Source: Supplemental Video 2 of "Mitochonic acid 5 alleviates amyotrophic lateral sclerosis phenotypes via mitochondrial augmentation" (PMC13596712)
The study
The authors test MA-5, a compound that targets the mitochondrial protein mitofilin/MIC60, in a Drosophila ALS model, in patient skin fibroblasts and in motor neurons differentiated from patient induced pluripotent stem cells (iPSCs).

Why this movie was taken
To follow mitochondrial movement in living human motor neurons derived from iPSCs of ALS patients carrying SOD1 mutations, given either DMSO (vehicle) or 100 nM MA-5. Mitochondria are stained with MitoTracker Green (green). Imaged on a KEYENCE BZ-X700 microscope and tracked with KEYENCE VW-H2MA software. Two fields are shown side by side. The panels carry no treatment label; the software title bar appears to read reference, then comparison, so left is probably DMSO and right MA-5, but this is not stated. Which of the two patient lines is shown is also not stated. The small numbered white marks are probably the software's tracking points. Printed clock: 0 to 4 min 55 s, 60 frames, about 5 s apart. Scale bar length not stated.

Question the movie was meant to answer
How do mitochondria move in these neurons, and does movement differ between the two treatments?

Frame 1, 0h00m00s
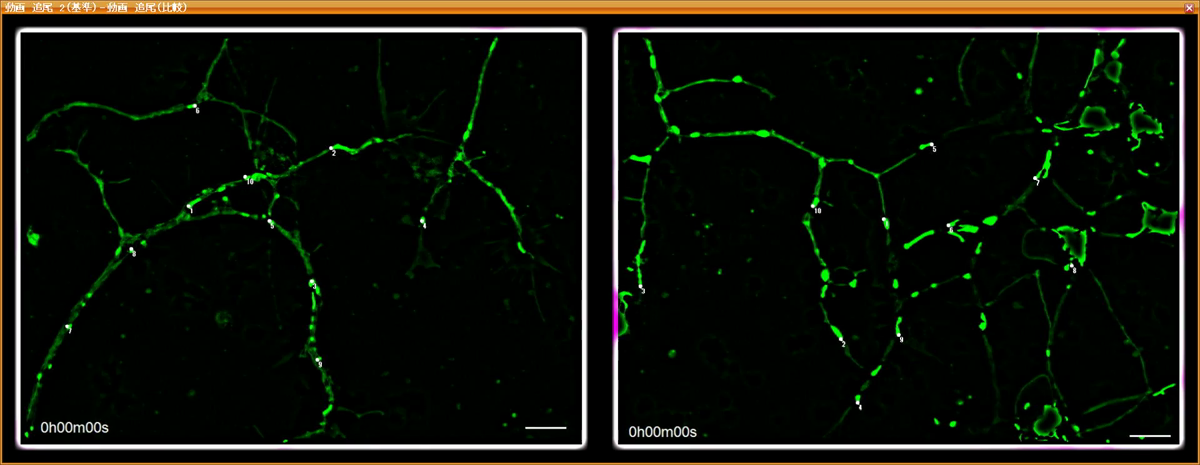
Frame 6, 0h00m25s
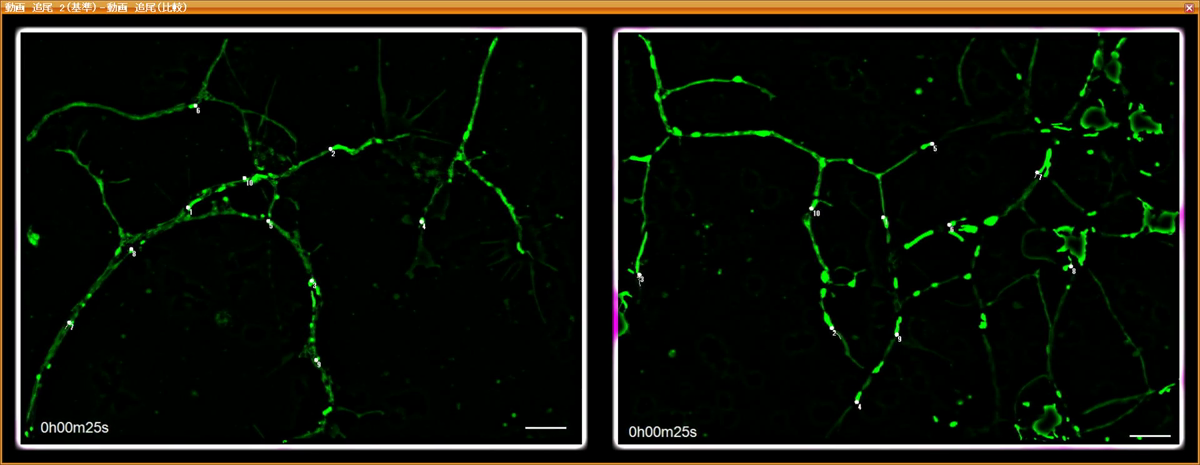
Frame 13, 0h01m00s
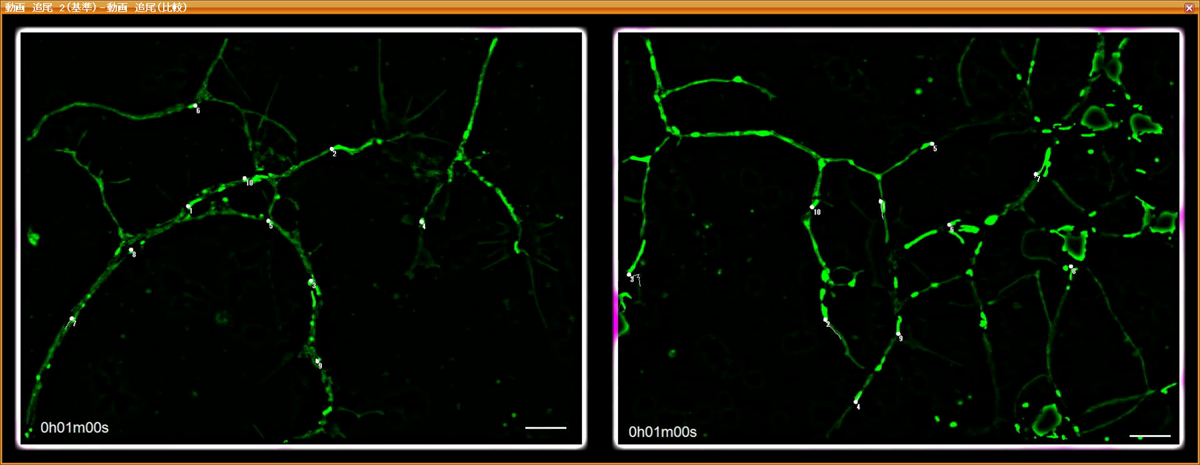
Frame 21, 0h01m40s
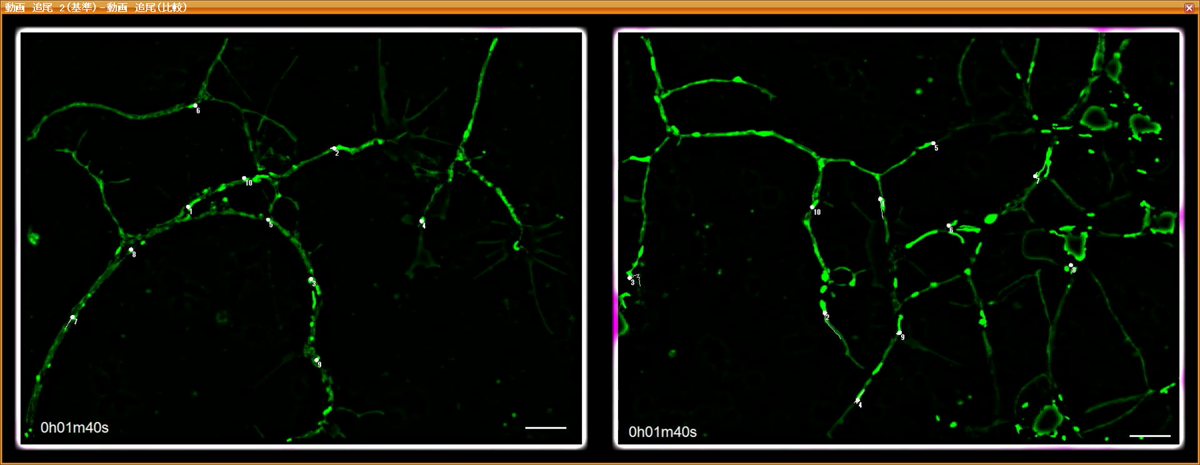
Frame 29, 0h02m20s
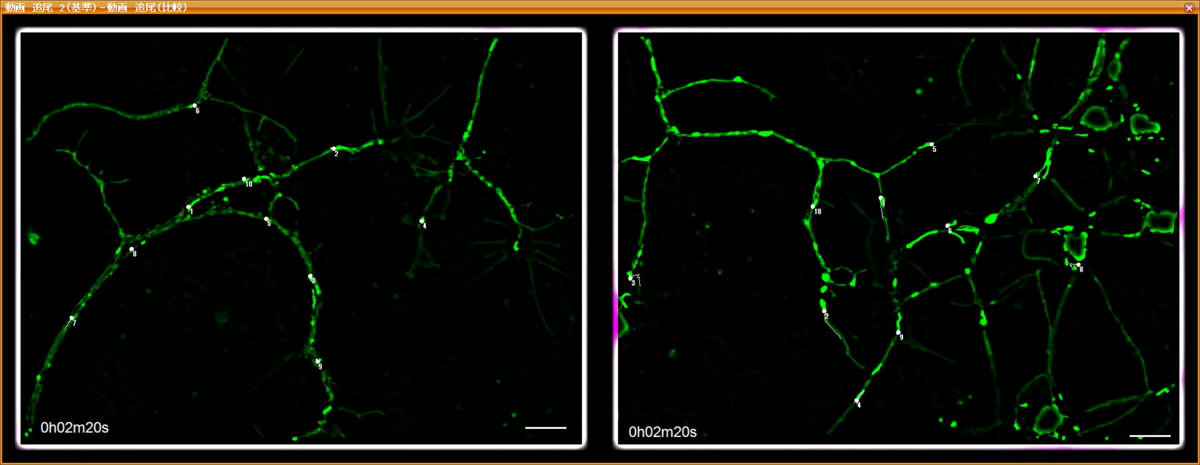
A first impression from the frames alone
Profile 2 slows like a relaxing spring and compacts with its neighbours into rounded beads. Seen: profile 2 covers most of its roughly one-bar displacement in the first 40 s, then slows gradually without reversing. It starts as an oblique rod and ends in a row of separate rounded beads near the node, leaving a thin, faint neurite behind. Inference: smooth deceleration fits release of stored tension, shortening of the neurite or mitochondrion, or a cargo pushed against a crowd better than stop-start motor runs. Rounding could be compression, division or early swelling. If so, a leading contribution to apparent drug-field motility is mechanical relaxation, not motor transport.

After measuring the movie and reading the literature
Mitochondrion runs, meets neighbour, then creeps
In one event, a mitochondrion in a human nerve-cell branch moves quickly until it nearly reaches a neighbour, then both creep slowly towards a branch point while the branch itself stays still; obstructed transport fits best, but a local elastic recoil cannot be ruled out.

Mitochondria in neurites run, pause and dock. The first reader saw profile 2, in the probable MA-5 field, slow like a relaxing spring and pack into rounded beads, and suggested that mechanical relaxation might pass for transport.

What cannot be settled comes first. The movie has no motor or myosin inhibitor and no membrane or microtubule marker, so no mechanism is shown. There is one event. Over the first 100 s an exponential decay and a run that breaks at 40 s fit equally well (RSS 14.6 and 14.3).

The movement is real. Profile 2 travels about one scale bar (41.6 px) towards a node, 54% of it in 40 s, and the green signal agrees with the marker. Over the whole movie a single exponential fits poorly, a line with three breaks fits best, and two-phase relaxation is intermediate, even allowing for correlated errors. A later standstill and step are visible.

The main slowing comes as the bright gap to neighbour N closes, at thresholds 150 and 200. Afterwards the two move in step (increment correlation 0.63-0.71) while the neurite's kink, side spot and loop stay within about 1 px. The neurite therefore does not shorten visibly. A dim strand already fills the gap, however, and profile 2 is beside it by 5-10 s. It could be another mitochondrion being approached or a stretched one recoiling.

The row of beads is mostly not new: its three bodies are separate at frame 1. Fading against a saturated display also makes static mitochondria lose about 40% of thresholded area. Only N shortens beyond the typical value while keeping its width.

The best explanation, at about 55%, is transport slowed by docked mitochondria and then joint creep, which is the 'crowd' option in the first reader's list. Elastic recoil of the strand is the main rival. The larger suggestion, that relaxation leads the field's motility, is not supported: 2 of 6 clearly displaced right-hand marks are front-loaded, and profile 1 jumps late. Run-then-stop beside a stationary mitochondrion appears clearly once in ten kymographs of Supplemental video 3; the joint creep does not.

The paper reports only average velocity. Main Figure 3 could not be opened; the four supplementary pages show no tracks. Stationary mitochondria acting as roadblocks are already published (PMC6579510). What remains is the joint creep, seen once. Profile 2 supplies about a third of the right-hand marks' net displacement, a caution about small samples.

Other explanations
1. Local elastic retraction of a stretched mitochondrion or strand joined to profile 2 (about 25%). For: exponential fits 0-100 s as well as the break; the dim strand shortens and brightens a little as profile 2 arrives; N's trailing edge shifts towards profile 2 at 30-40 s, perhaps because the strand joins it. Against: a dip in brightness separates strand and profile 2 in most early frames, profile 2 keeps its length during the fast phase, and later steps are not a simple relaxation.
2. Cytoskeletal flow or contraction inside a fixed neurite sheath (about 12%). For: joint late movement, larger farther from the node (slope 1.5). Against: N does not move nodeward in the fast phase.
3. Shortening of the whole neurite or field drift (under 5%): landmarks fixed.
4. Pearling, division or swelling as the source of the row: rejected, since the bodies pre-exist; rounding of N remains possible.
5. Tracking artefact: rejected, green kymograph agrees.

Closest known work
Nearest: PMC6579510 (passages opened): in zebrafish axons mitochondria pause more and use a slow state near stationary ones. Same: run then slow at a neighbour. Left as new: the arriving and docked mitochondria creeping together, seen once here.
PMC6013701 (passages opened): rod mitochondria in Xenopus melanophores shorten during retrograde runs. Differs: profile 2 keeps its length while running.
PMC13131845 (passages opened): simulation of mitochondrial jamming in axons; same crowding idea, no such live event in the passages read.
PMC13627768 (passages opened): pearling review; here the beads are separate from the start.
PMC4705540 and PMC5544698 (search abstracts only): fusion between moving and stationary axonal mitochondria; docked mitochondria moving in bulk with microtubules.

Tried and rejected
Field drift and neurite shortening; division into beads; tracker artefact. Field-wide release at time zero: right-panel frame-to-frame change does fall (0.022 to 0.008), which is in its favour, but it also falls in both video 3 panels, and most right-hand marks are not front-loaded. Single exponential over the whole movie fits poorly, but over 0-100 s it cannot be rejected. Absolute speeds not given, as bar length is unstated. The 'top' kymograph missed its neurite and was ignored.

